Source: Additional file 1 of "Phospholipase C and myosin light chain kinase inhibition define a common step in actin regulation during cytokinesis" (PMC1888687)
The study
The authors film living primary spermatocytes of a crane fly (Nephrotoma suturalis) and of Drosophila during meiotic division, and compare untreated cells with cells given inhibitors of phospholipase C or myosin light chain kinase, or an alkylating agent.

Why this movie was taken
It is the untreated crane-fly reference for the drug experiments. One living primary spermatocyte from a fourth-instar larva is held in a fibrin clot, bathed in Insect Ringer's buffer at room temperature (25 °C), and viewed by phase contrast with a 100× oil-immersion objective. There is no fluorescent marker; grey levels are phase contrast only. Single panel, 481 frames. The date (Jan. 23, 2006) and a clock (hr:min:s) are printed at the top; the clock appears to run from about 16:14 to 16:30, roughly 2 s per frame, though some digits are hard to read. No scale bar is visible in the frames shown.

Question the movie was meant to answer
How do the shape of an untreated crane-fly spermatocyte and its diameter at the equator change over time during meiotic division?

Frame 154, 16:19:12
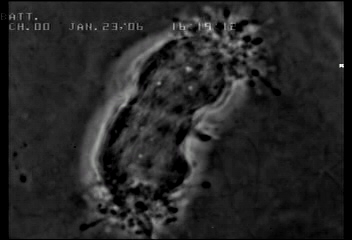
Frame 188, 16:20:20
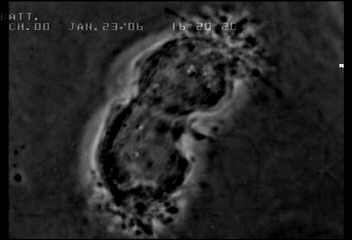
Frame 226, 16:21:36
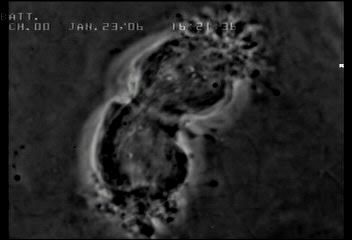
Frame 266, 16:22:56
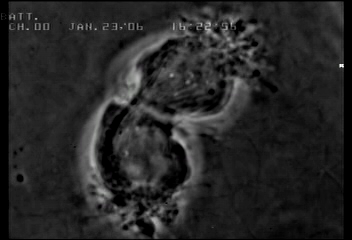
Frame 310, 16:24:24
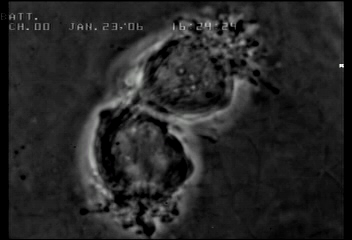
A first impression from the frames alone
Cleavage becomes almost one-sided, leaving the neck at the edge of the cell. Seen: after about 16:19 the notch hardly moves while the opposite furrow crosses most of the cell, so the neck lies against one flank. Known: one-sided ingression occurs in other systems, where uneven contractility or adhesion can cause it. Inference: the notch may be held in place by the clot, by the thick mantle beside it or by an off-centre midzone, or its part of the ring may have finished early. The background does not predict this for the untreated reference cell.

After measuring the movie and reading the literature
Dividing fly sperm-precursor cell pinches from one side
In one untreated crane-fly cell both flanks indent at first, but after about five minutes one flank nearly stops while the other cuts across, so the last bridge lies at the edge of the cell; one-sided pinching is well known in other animal cells and its cause here is untested.

What cannot be settled comes first. The cause of the asymmetry needs optical sections, labelled myosin and tubulin, and comparison of clot-held with free cells. None is available, and there is one untreated crane-fly movie, so the claim rests on 1 of 1 cell.

In that cell, both flanks of the equator move in during the first five minutes; the furrow side accounts for 45-58% of the movement at frame 154 (16:19:12). The notch then nearly stops, at 0.02-0.4 px/min through frame 310, while the opposite furrow moves about 6.5 px/min on two of three lines. The furrow-side share rises to 0.76 at frame 310 and 0.88 at 391. Drift is at most 0.05 px. The final neck lies on the left flank. The first reader's observation is confirmed, except that the notch had already advanced 11-16 px and moves outward again after about frame 330.

Two results went against my reading. The total closing speed is not shown to be conserved: the line A furrow edge is noisy and line B slows. A fainter band runs ahead of the bright furrow front, so front position is uncertain by up to about 30 px and a depth effect is not fully excluded.

Among four other movies measured, two become clearly uneven: S3 (0.81 at 48% closed) and S9 (0.75 at 61%). Both are drug-treated. S5 (0.60) and S7 (0.51) stop at 24-31% closure, when the main cell was also near-even, so they neither support nor refute the finding. None ends with a neck on the flank.

I slightly prefer local restraint of the cortex (about 40%) to intrinsic asymmetry (about 35%). Bright material fills the notch and the cells sit in fibrin. But no attachment is seen, and in S9 the faster side is nearer an adhering mass. For intrinsic asymmetry, the paper's fixed untreated cell has a one-sided notch with microtubules along the other flank.

The source paper prints this cell in Fig. 2A, with the asymmetry visible, but plots only diameter. Its untreated Drosophila cell in Fig. 7A has a roughly centred neck. Bead attachment makes ring closure asymmetric in worm cells, and that paper calls unilateral cytokinesis ubiquitous; adhesion does the same in HeLa cells. I found no measurement in crane-fly spermatocytes. This is a real, ordinary example of known behaviour, and a reminder that a diameter plot can hide a one-sided division.

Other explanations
1. Intrinsic asymmetry: uneven contractility or off-centre spindle (about 35%, inferred). For: a fixed untreated crane-fly cell (1 cell) has a deep notch on one side, microtubules along the other flank and uneven equatorial actin (Fig. 6A,A'); S3 is already uneven (0.76) about when drug arrives. Against: a displaced spindle may be a consequence; no label in this movie; the main cell starts near-even.
2. Daughters swivelling or rounding about an off-centre neck (about 15% as main cause). For: late outward retreat of the notch; daughters pressed together. Against: the notch has stopped by about frames 154-188, before the daughters press together.
3. Tilted division plane, with a more centred neck at another depth (about 10%). For: the faint band runs ahead of the bright front. Against: by frames 370-391 the cleft runs almost to the flank with a dark neck there and no second bridge in the centre.
4. Notch part of the ring finished early: not separable from rival 1.
5. Stage drift: excluded.

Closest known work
Nearest, passages opened: PMC10709429 calls unilateral cytokinesis ubiquitous in invertebrates and vertebrates; two adhesive beads make ring closure asymmetric in isolated C. elegans AB cells. Same outcome; here there is no causal test. 
PMC4949487 (passages opened): stronger adhesion reduces ingression on the attached side in HeLa cells; different cell and substrate.
Openings only: PMC12013513 (anillin, unilateral furrowing in the C. elegans zygote), PMC7349700 (multinucleate Dictyostelium), PMC12916326 (yolk-anchored embryos); PMC5715026 (IFT proteins and symmetric furrows in renal cells).
Left as new: only a measured example in a crane-fly spermatocyte, whose picture the source already prints. No paper measuring this was found; older non-open work could not be searched.

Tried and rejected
Automatic narrowest-width tracking locked on to small bright spots and the midline band and was discarded. Ridge tracking of the furrow is threshold-dependent. The idea that the free side speeds up to keep total closure constant was tested and dropped. Using S7 as a symmetric control was dropped after matching by closure stage. S2 was not measured because it shifts, refocuses and rotates. Stage drift rejected.

